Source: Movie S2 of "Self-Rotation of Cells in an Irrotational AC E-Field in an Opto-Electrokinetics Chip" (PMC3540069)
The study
The authors put mouse cells in an opto-electrokinetic chip, a liquid chamber between a conductive glass and a light-sensitive amorphous silicon layer. With an AC voltage applied, light projected onto the silicon acts as a movable electrode, creating a local non-uniform electric field. They test how different cell types respond to voltage and frequency.

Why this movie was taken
It covers the white blood cells, from C57 mice, suspended in sucrose/water without net flow. Grey-scale microscope view, single panel, no fluorescent marker. The bright shapes (a disc, a square with a dark centre and a ring) are the projected light; the rest is the dark field. A 10 µm polystyrene bead serves as control. On-screen labels give 20 Vpp and a frequency from 50 kHz to 200 kHz. No clock or scale bar is visible in the supplied frames; real timing is unknown. It is unsure whether these cells came from blood (with or without heparin) or spleen. Many frames are repeats.

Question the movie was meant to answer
Does applied frequency affect the position or motion of the cells relative to the light patterns, and does the bead respond similarly?

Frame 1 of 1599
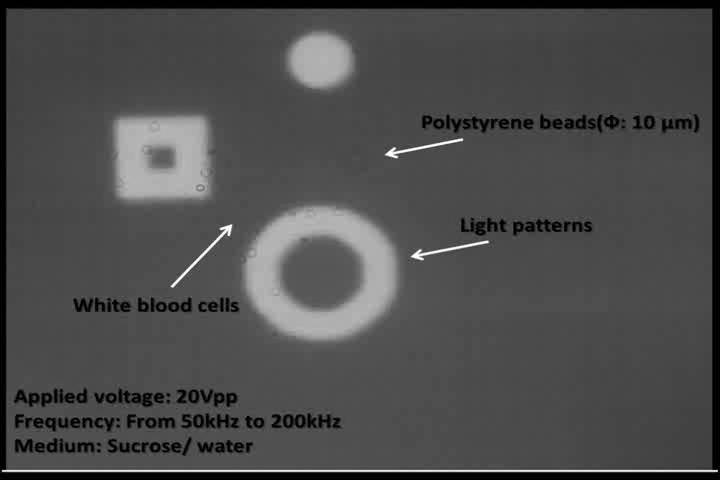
White blood cells suspended in sucrose/water are being tested here as electrical objects. Each has a thin, insulating plasma membrane around a conductive, ion-rich cytoplasm and nucleus, while sucrose supports the cell osmotically with few ions. From other work, the membrane largely screens the interior at low AC frequency, so a cell polarizes less than its medium and is pushed from strong field (negative dielectrophoresis). As frequency rises, current couples through the membrane capacitance, the interior counts, and the cell can be drawn toward strong field. Membrane area, folding and integrity set that crossover. A solid polystyrene bead lacks this shell structure, so it helps separate cell-specific responses from flow that would carry any particle. The 50–200 kHz sweep probes this dependence.

At the start, round cell outlines lie on the lit square and ring, with several at their borders, where field gradients should be steep, and a few just outside. That fits attraction to illuminated zones, but cells are also easier to see against light, so the distribution is not yet proof. The bead is faint in the dark region between patterns. One frame cannot reveal motion, the current frequency, or whether the field is already on.

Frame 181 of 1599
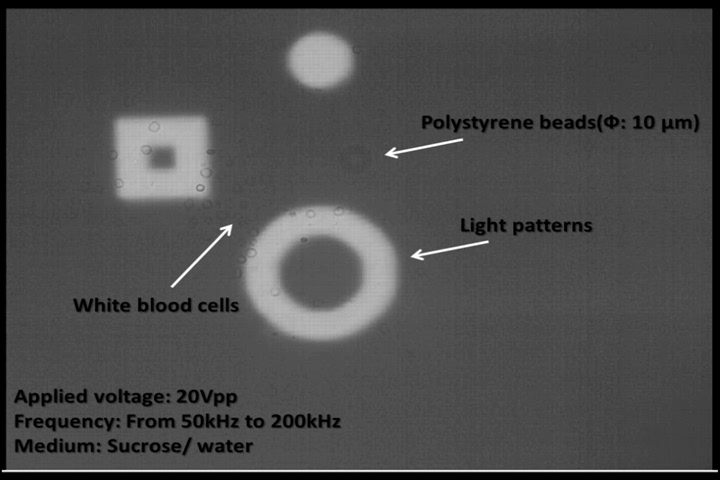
The white blood cells and the bead held their positions: the same cells sit on the square, around its dark centre and along the ring's borders, with no detectable drift or shape change. This would fit cells resting on the chip floor without net flow, or held where forces balance. However, the movie contains many repeated frames and this opening may be a still held for its labels, so the stillness says nothing yet about frequency response or about whether the cells can crawl.

The sharper image corrects my first impression of the distribution: more cells than I credited lie in the dark, between the square and the ring, and one touches the disc's edge. Confinement to the light is therefore weaker than it seemed. Cells also differ, some being larger, pale and round and others small and dark, probably reflecting mixed leukocyte types, damaged cells or focus. Such differences in size and membrane could give them different crossover frequencies.

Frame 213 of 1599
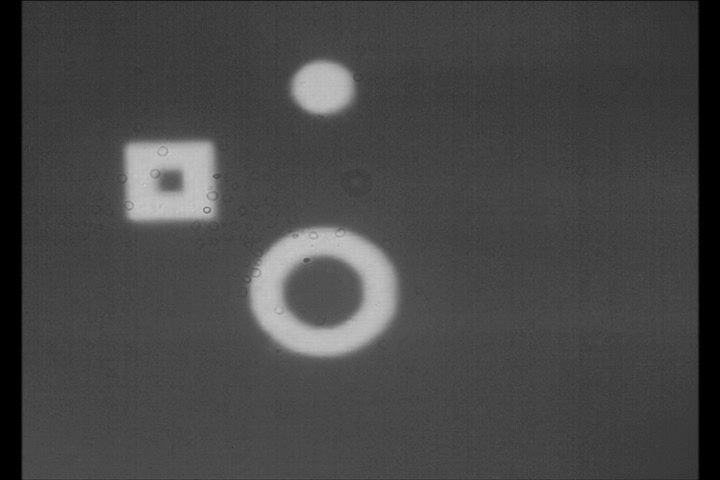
The white blood cells show no resolvable response yet. Their pattern relative to one another, the light patterns and the bead matches the labelled still; the whole scene is only rescaled as the labels disappear. The still was probably taken from this recording, so the match does not show that cells were held in place over time.

The clearer view shows still more cells in the dark, clustered between the square and the ring, with at least one inside the ring's dark centre. The cells are therefore not collected only on the light. They may have settled there before the field acted, or forces on them may be weak away from the light edges.

The bead looks about three times as wide as most cells, though mouse lymphocytes are typically 6–7 µm. Its broad, faint halo suggests it is out of focus, perhaps at another height where the field differs, which would make it a less closely matched control.

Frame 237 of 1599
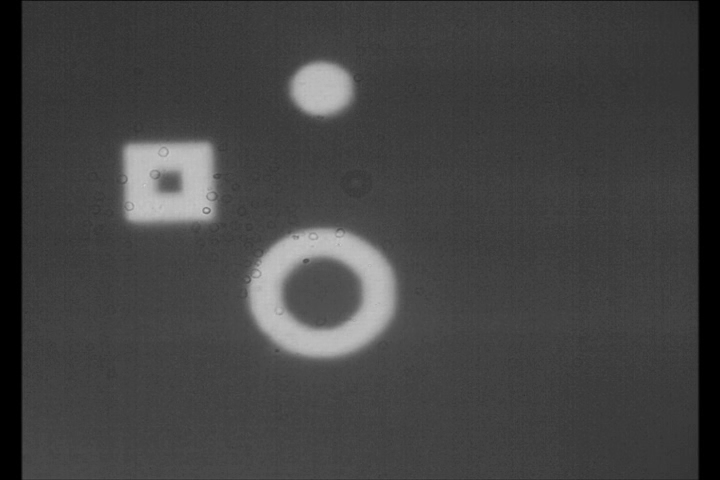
The white blood cells stay where they were, with no resolvable movement toward or away from the light, and the bead stays put too. This stretch appears to be live recording, because the projected shapes wobble slightly between frames while the cells do not move with them. The stillness is therefore better evidence than the opening still that cells are resting rather than being carried by flow.

It does not show that they are trapped. The wobble is only a fraction of a cell width, too small to test whether a cell follows the light edge. Cells of this size also diffuse slowly and probably settle onto the chip floor, so they could keep their places over a short interval without any field.

Cells on the light, at its borders and in the dark between the square and the ring are equally still. Either the field is off, or the forces on them are balanced or too weak to overcome drag and surface contact.

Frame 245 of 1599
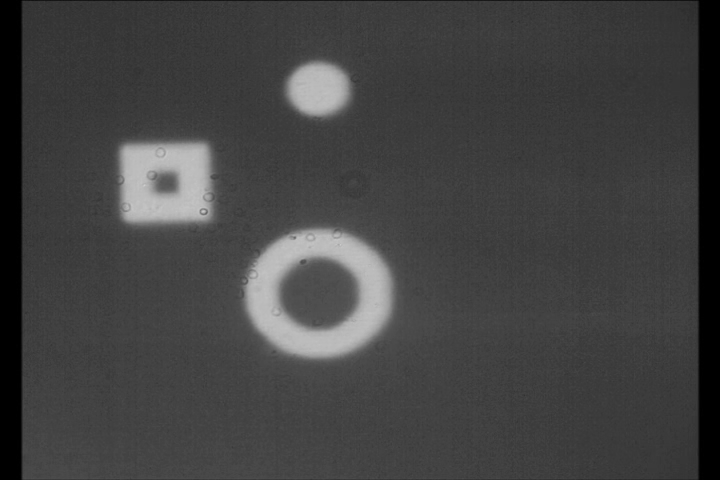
The white blood cells still show no resolvable response to the light. Cells, bead and all three light patterns shift sideways together by well under one cell diameter, keeping their spacing to within the small wobble already seen. Cells on the square, cells in the dark and the much larger bead all shift alike. A dielectrophoretic force should act unequally on them, because it depends on the local field gradient and on particle size and electrical properties. Liquid flow could carry cells and bead together, but not the projected light. The shift therefore most likely comes from the view moving, and it does not show cells being towed by a light edge.

Cells in the dark between the square and the ring look fainter, but those against the light remain clear, so this is probably lost image contrast rather than cells leaving or lysing. Whether the field is on remains undecided.

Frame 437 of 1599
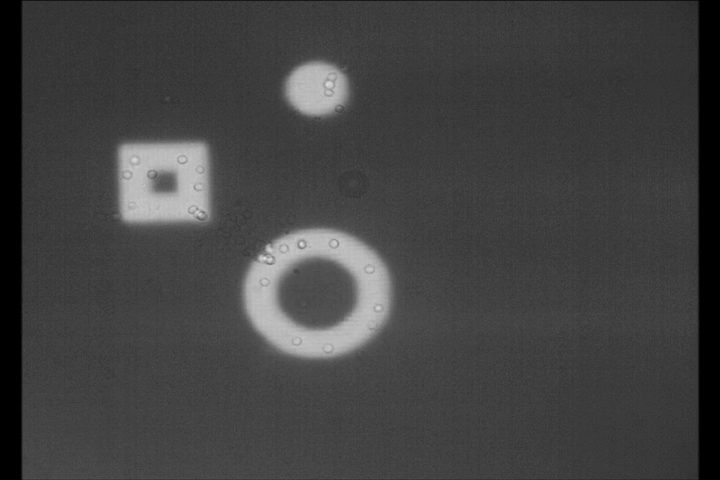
The white blood cells now respond to the light patterns, and the response reverses. From about frame 260 cells start leaving the square and ring. A few first step farther onto the light and turn bright-centred, probably lifting, but they too pass out over the edges, and by about 330 both patterns are almost empty while faint cells crowd together in the dark between them. At about 390 the motion turns abruptly: cells return, first on the disc, then on the ring and square, and more now sit on the light than before. They leave and return on several sides, which no one-way flow explains. The sequence fits negative followed by positive dielectrophoresis: as frequency rises, current probably couples through the membrane and the conductive cytoplasm makes the cell more polarizable than the sucrose. No label is visible here, so the frequency change is inferred.

Touching cells on the disc and at the ring's edge may be held together by attraction between their induced dipoles.

The bead does not join in. One cell beside the square's dark centre also stays, probably adhered, and the bead keeps its distance from that cell while the light slips slightly relative to both. The bead is therefore probably stuck too, and says little about its own polarizability. Firm surface contact cannot explain most cells' earlier stillness.

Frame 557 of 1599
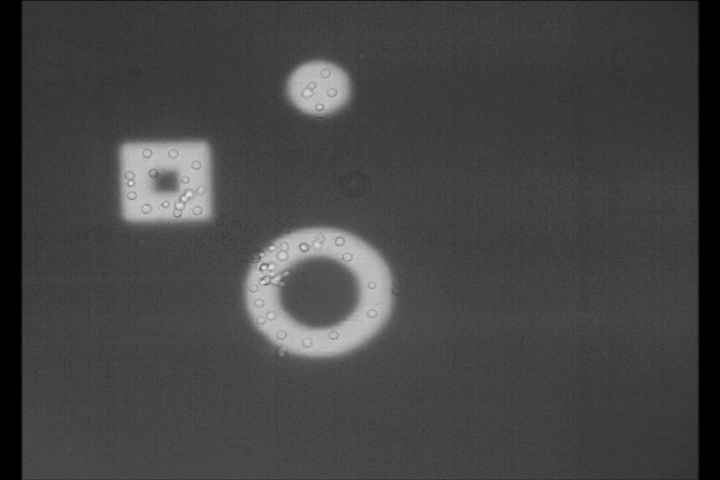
The white blood cells keep collecting on the light, supporting positive dielectrophoresis. They become more numerous on the square and ring, while the faint group between these patterns thins. One cell also leaves the ring's dark centre and crosses outward onto the light, so cells enter the ring from both sides, which a one-way flow would not explain. The bead stays still in the dark.

Once on the light, many cells space themselves apart. The disc's cells spread out early and then barely move. The field above the light is probably mostly vertical, so side-by-side induced dipoles repel. Where cells are crowded, on the square and at the ring's side facing the dark group, they form short chains, probably dipoles aligning along tilted field lines. The disc's clump partly dispersed, so dipole attraction did not hold all of it together, as I had suggested.

The cell beside the square's dark centre remains fixed. Another cell comes onto the square's corner at about frame 440, turns bright and touches its neighbours, but slides back over the edge by about 490. It may have been lifted above them and lost its hold, or been poorly polarized, so not every cell responds alike.

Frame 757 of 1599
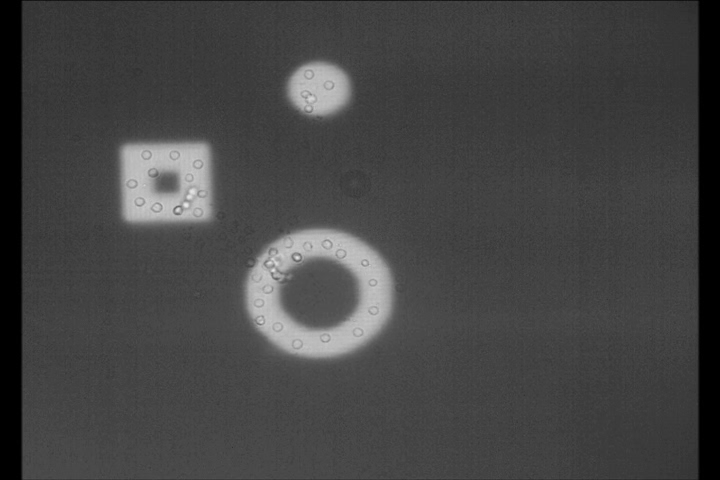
The white blood cells stay attracted to the light, but recruitment has slowed, and interactions between the cells now shape the pattern. Around the ring they become more evenly spaced, and a cell at its outer edge probably enters, consistent with repulsion between side-by-side dipoles. On the square one bright-centred cell slips off the outer edge, and its former neighbours spread into the gap.

The clusters keep rearranging. The square's chain bunches and straightens again, while the ring's clump facing the dark group tightens. On the disc, three cells gather into a partly overlapping group, so my statement that its cells barely move no longer holds. The overlap and bright centres suggest some cells sit higher, probably stacked head-to-tail along near-vertical field lines, where induced dipoles attract.

Faint objects between square and ring remain outside the light. They may be damaged cells with leaky membranes and ion-poor interiors, or debris. The bead and the cell beside the square's dark centre stay fixed.

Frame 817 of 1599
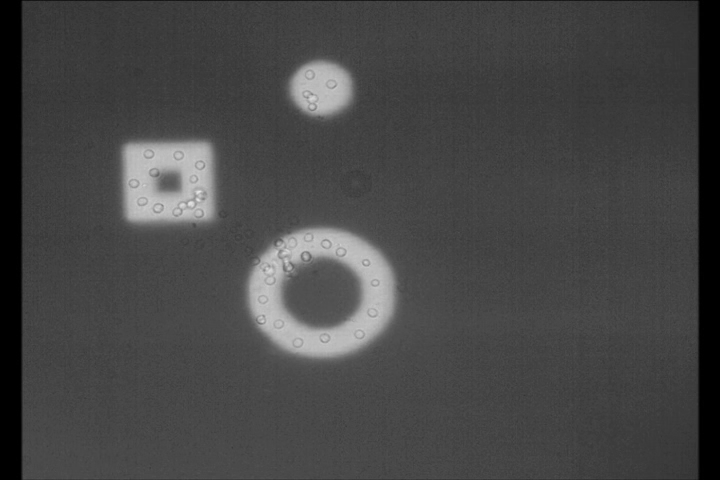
The white blood cells remain held on the light by apparent positive dielectrophoresis, with little further recruitment, while cell–cell forces rearrange the crowded places. On the ring, the clump facing the dark group separates into a short chain reaching across the lit band and a second knot nearer the outer edge, which apparently takes in a neighbouring cell. A dark-rimmed cell beside the clump slides along the inner edge, and the cell outside it shifts outward, consistent with side-by-side dipoles repelling.

On the square, the chain swings round until its end meets a previously separate cell, and they overlap. The disc's third cell moves closer to its overlapping pair. Such captures fit attraction along tilted or near-vertical field lines, though surface adhesion could help keep the contacts.

Isolated cells, meanwhile, largely hold their spacing, so the field's pull and mutual repulsion probably balance there. The bead still shows no attraction to the light, and faint objects remain in the dark, leaving no sign of another frequency-driven reversal.

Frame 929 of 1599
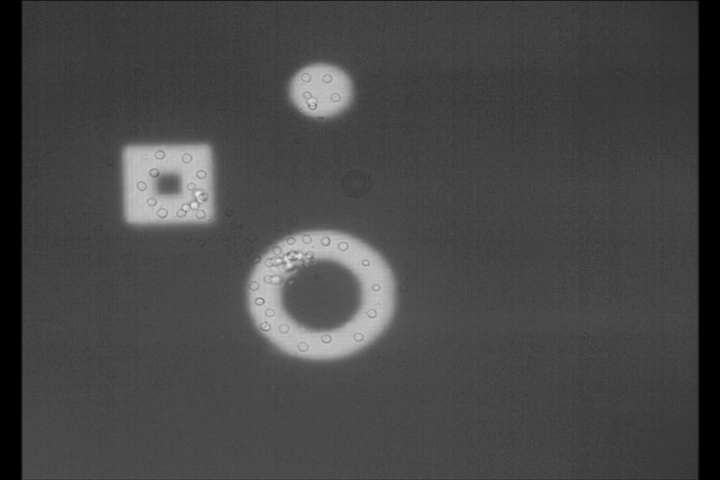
The white blood cells remain attracted to the light, and a few newcomers now show how each arrival disturbs its neighbours. A fresh cell settles on the disc beside an isolated one, which shifts away. Two more take up places at the ring's outer edge, and the cells next to them slide along the band, away from the clump. This fits positive dielectrophoresis opposed by side-by-side dipole repulsion. Recruitment is therefore slow rather than nearly over, although the newcomers' source is unclear.

The ring's clump loosens and reassembles: its chain, once across the band, comes to lie along the inner edge and joins the dark-rimmed cell there. Contacts thus break and re-form, so firm adhesion does not dominate.

Most isolated cells on the square creep steadily toward the side nearest the ring, by about one cell width, while the fixed cell beside the dark centre stays. Repulsion alone does not readily explain this shared direction; weak local flow near the lit silicon is possible. The bead remains still, as do the ring's far-side cells, which argues against uniform flow.

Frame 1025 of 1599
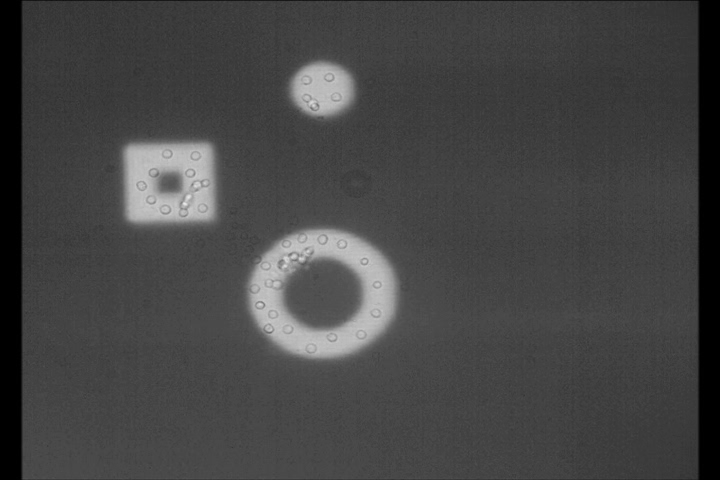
The white blood cells stay in apparent positive dielectrophoresis. With no clear new arrivals, the changes come mainly from cells redistributing on the light. On the square, the clump bunches, then stretches into a chain from the inner region to the outer border. As it swings out, a single cell beside it retreats about one cell width toward the dark centre, which fits side-by-side dipole repulsion. The chain then parts and its pieces nearly realign, so these contacts remain reversible.

On the ring, the clump opens into two knots, then gathers near the inner edge, apparently taking in a neighbour from the outer band. Cells beyond that neighbour shift back toward the gap, while those on the opposite side of the clump slide farther away, probably adjusting to new spacing.

Two of the square's cells keep creeping as before, but others hold or move the opposite way. This weakens my suggestion of a shared local flow there. The fixed cell and the bead do not respond, and the faint objects remain outside the light.

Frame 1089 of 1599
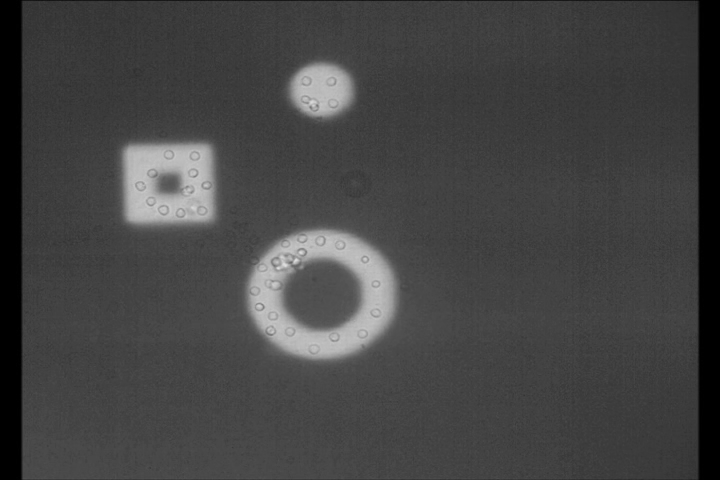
The white blood cells remain held on the light by apparent positive dielectrophoresis, but the square's chain comes apart. It breaks first in the middle. Its outermost cell then stays near the border while the overlapping pair beside it moves about one cell width inward, to the dark centre's edge. The former neighbours then sit separately, as expected if side-by-side dipoles repel once they leave a shared field line.

The bright cells from the chain's other half blur and fade while drifting nearly one cell width toward a separate cell by the square's corner. Nearby cells stay sharp, so this is not a general focus change. They probably rise out of the focal plane, which fits my suggestion that bright-centred cells sit higher; lysis is possible, since swelling and lost contrast could look similar.

On the ring, the clump holds as a chain, then bunches late and its end cell separates. One disc cell shifts toward the edge, probably respacing. The bead and the square's fixed cell stay put, and no wholesale exit signals another frequency-driven reversal.

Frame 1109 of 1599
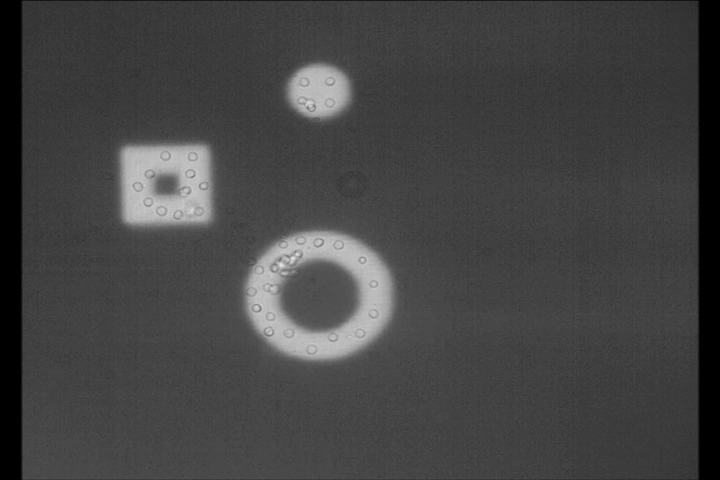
The white blood cells remain held on the light by apparent positive dielectrophoresis, and the only clear rearrangement is in the ring's clump. The end cell that had just separated keeps its place relative to the ring. The bright cells beside it regroup into a slanted chain that meets it again, while a few others slide along the inner edge to lie between the chain and the dark centre. So the separation was brief. Bunching and chaining probably continue because dipole attraction and repulsion change as crowded cells shift position and height, with no change of frequency needed.

On the square, the faded cells persist as a blurred patch beside the separate cell at the corner, not beside the chain's former end cell. That favours cells lifted out of focus but still held above the light, although swollen, damaged cells remain possible. The pair at the dark centre's edge stays together. Elsewhere, isolated cells largely keep their spacing, and the bead moves only with the whole view.

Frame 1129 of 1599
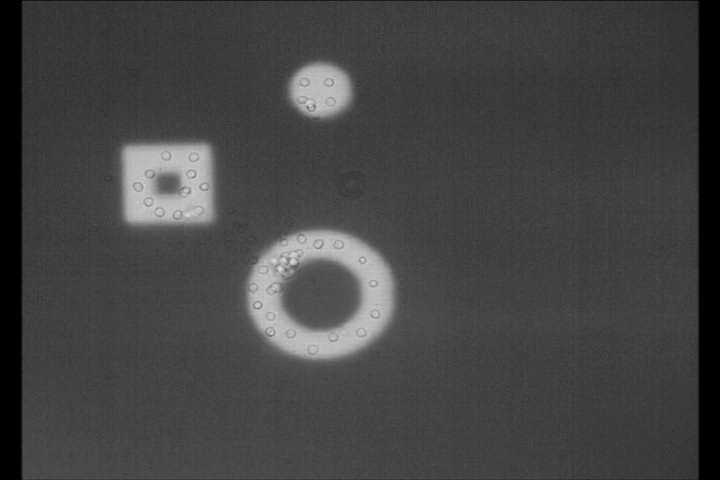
The white blood cells remain held on the light by apparent positive dielectrophoresis, while the ring's clump collapses from a slanted chain into a compact bunch. Its upper end loosens first. Then several bright-centred cells gather beside the inner edge, probably piling at different heights as dipole attraction along near-vertical field lines outweighs sideways repulsion. Close by, a touching pair overlaps more, and the cells just outside the clump move about half a cell width inward or along the band toward it, perhaps filling space as the chain shortens. Most cells farther around the ring keep their spacing, so the disturbance is local.

On the square, the blurred patch slips outward toward the nearby border and flattens into a bright streak between the corner cell and the next cell along that border. Its drift toward the edge, while sharp neighbours stay, suggests it is held more loosely than they are. Out-of-focus, lifted cells would fit, though damaged cells remain possible. The bead and isolated cells stay put, with no sign of a frequency-driven reversal.

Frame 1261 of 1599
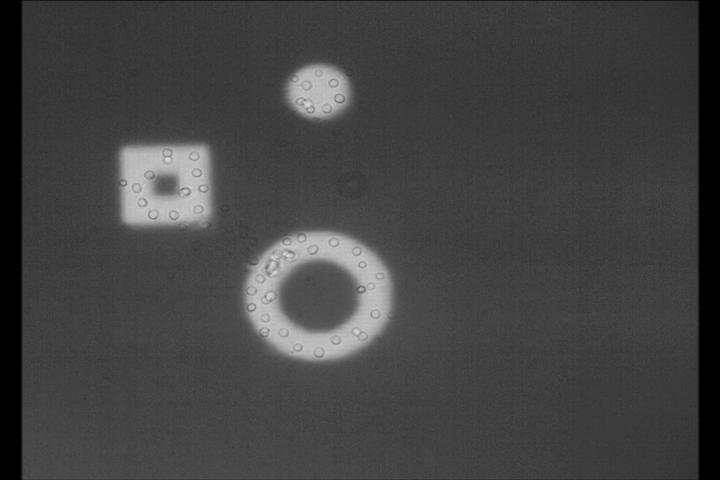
Recruitment of white blood cells surges again, still in the direction of positive dielectrophoresis. Newcomers reach the disc from several sides; one enters from the dark and the resident nearest it shifts along the rim, again consistent with dipole repulsion. Others join the ring's previously sparse far side, one ending at its inner edge, while another takes a place at the square's outer border. A cell enters the square, docks against a resident and turns bright while touching it, so orientation or height can still favour attraction. Cells may be arriving from farther away or settling from above; a stronger pull at higher frequency is possible but unproven.

On the ring, the compact bunch opens into two groups, away from the inner edge. On the square, the blurred patch slides off the light while its sharp neighbour stays, much as bright cells slipped off the square earlier. Two explanations remain: cells pushed up by crowding may sit too high to be held by the light beneath, or they may be damaged, with leaky membranes and ion-poor interiors. Nothing here reports membrane integrity. The bead stays put.

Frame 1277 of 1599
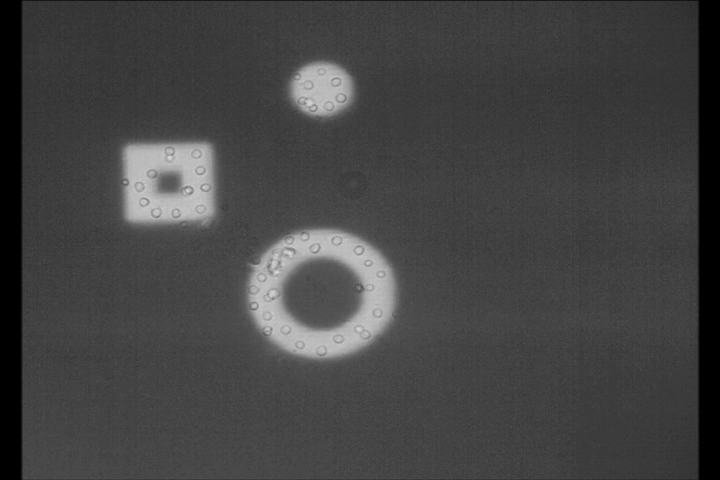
The white blood cells stay in apparent positive dielectrophoresis, and the surge of arrivals pauses over this short stretch, with no clear newcomer on the disc, square or ring. The main adjustment is on the ring's far side, where cells recently joined. The dark-rimmed cell moves about half a cell width inward, to straddle the border of the ring's dark centre, and a paler neighbour follows slightly. Another cell close by moves outward by a similar distance. Such opposite motions rule out a shared drift of the view and probably reflect newcomers respacing through side-by-side dipole repulsion.

The ring's clump keeps its two groups, and the touching pairs on the square and disc remain together, so these contacts persist for now. The blurred patch stays just outside the square's border instead of moving farther away. It could be weakly repelled or barely polarized; this interval cannot tell. The bead shows no attraction to the light, and nothing suggests another frequency-driven reversal.

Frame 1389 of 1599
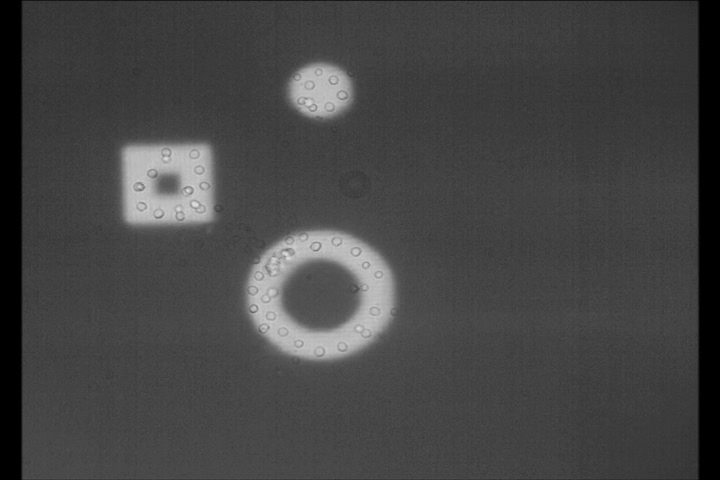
White blood cell arrivals resume at the square, and here newcomers mostly pair with residents instead of displacing them sideways. The cell waiting at the square's far border moves onto the light, becomes bright-centred and overlaps the nearest resident. The bright cell then appears on that resident's inner side before overlapping it again, so it probably passes over it. Two more overlapping pairs form along the side facing the ring. This strengthens the idea of cells stacking at different heights, where dipoles along a near-vertical field attract, though exact focal heights are unknown.

Another dark cell creeps from the darkness to the square's border, and a few appear just outside the disc and ring, so recruitment by apparent positive dielectrophoresis continues; the earlier pause was brief.

The ring's clump keeps its two groups and most isolated cells hold their spacing. The blurred patch and faint objects between square and ring still fail to enter the light, consistent with weak polarization. The bead stays put, with no sign of a frequency-driven reversal.

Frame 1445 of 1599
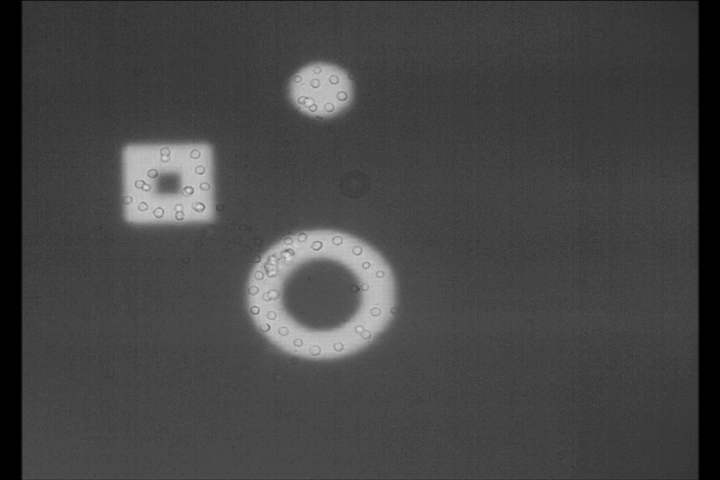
White blood cells keep trickling onto the light by apparent positive dielectrophoresis, while the pairs already there change how they overlap. On the square's side facing the ring, one touching pair closes early into what looks like a single bright-centred cell. This fits one cell moving over the other as dipoles align along a near-vertical field. At the far side, the opposite happens: the bright newcomer slips off its resident to the inner side and stays touching, so overlap there is not a fixed end state and a small tilt or height change may shift the balance.

A further cell reaches the square's far border late, below that pair. On the disc, the central cell shifts about half a cell width from its edgeward neighbour, and two cells on the ring creep along the band, probably respacing.

Attraction is not uniform: the dark cell at the square's border still does not enter, perhaps because it is damaged or stuck. The bead stays put, and no exit signals a frequency-driven reversal.

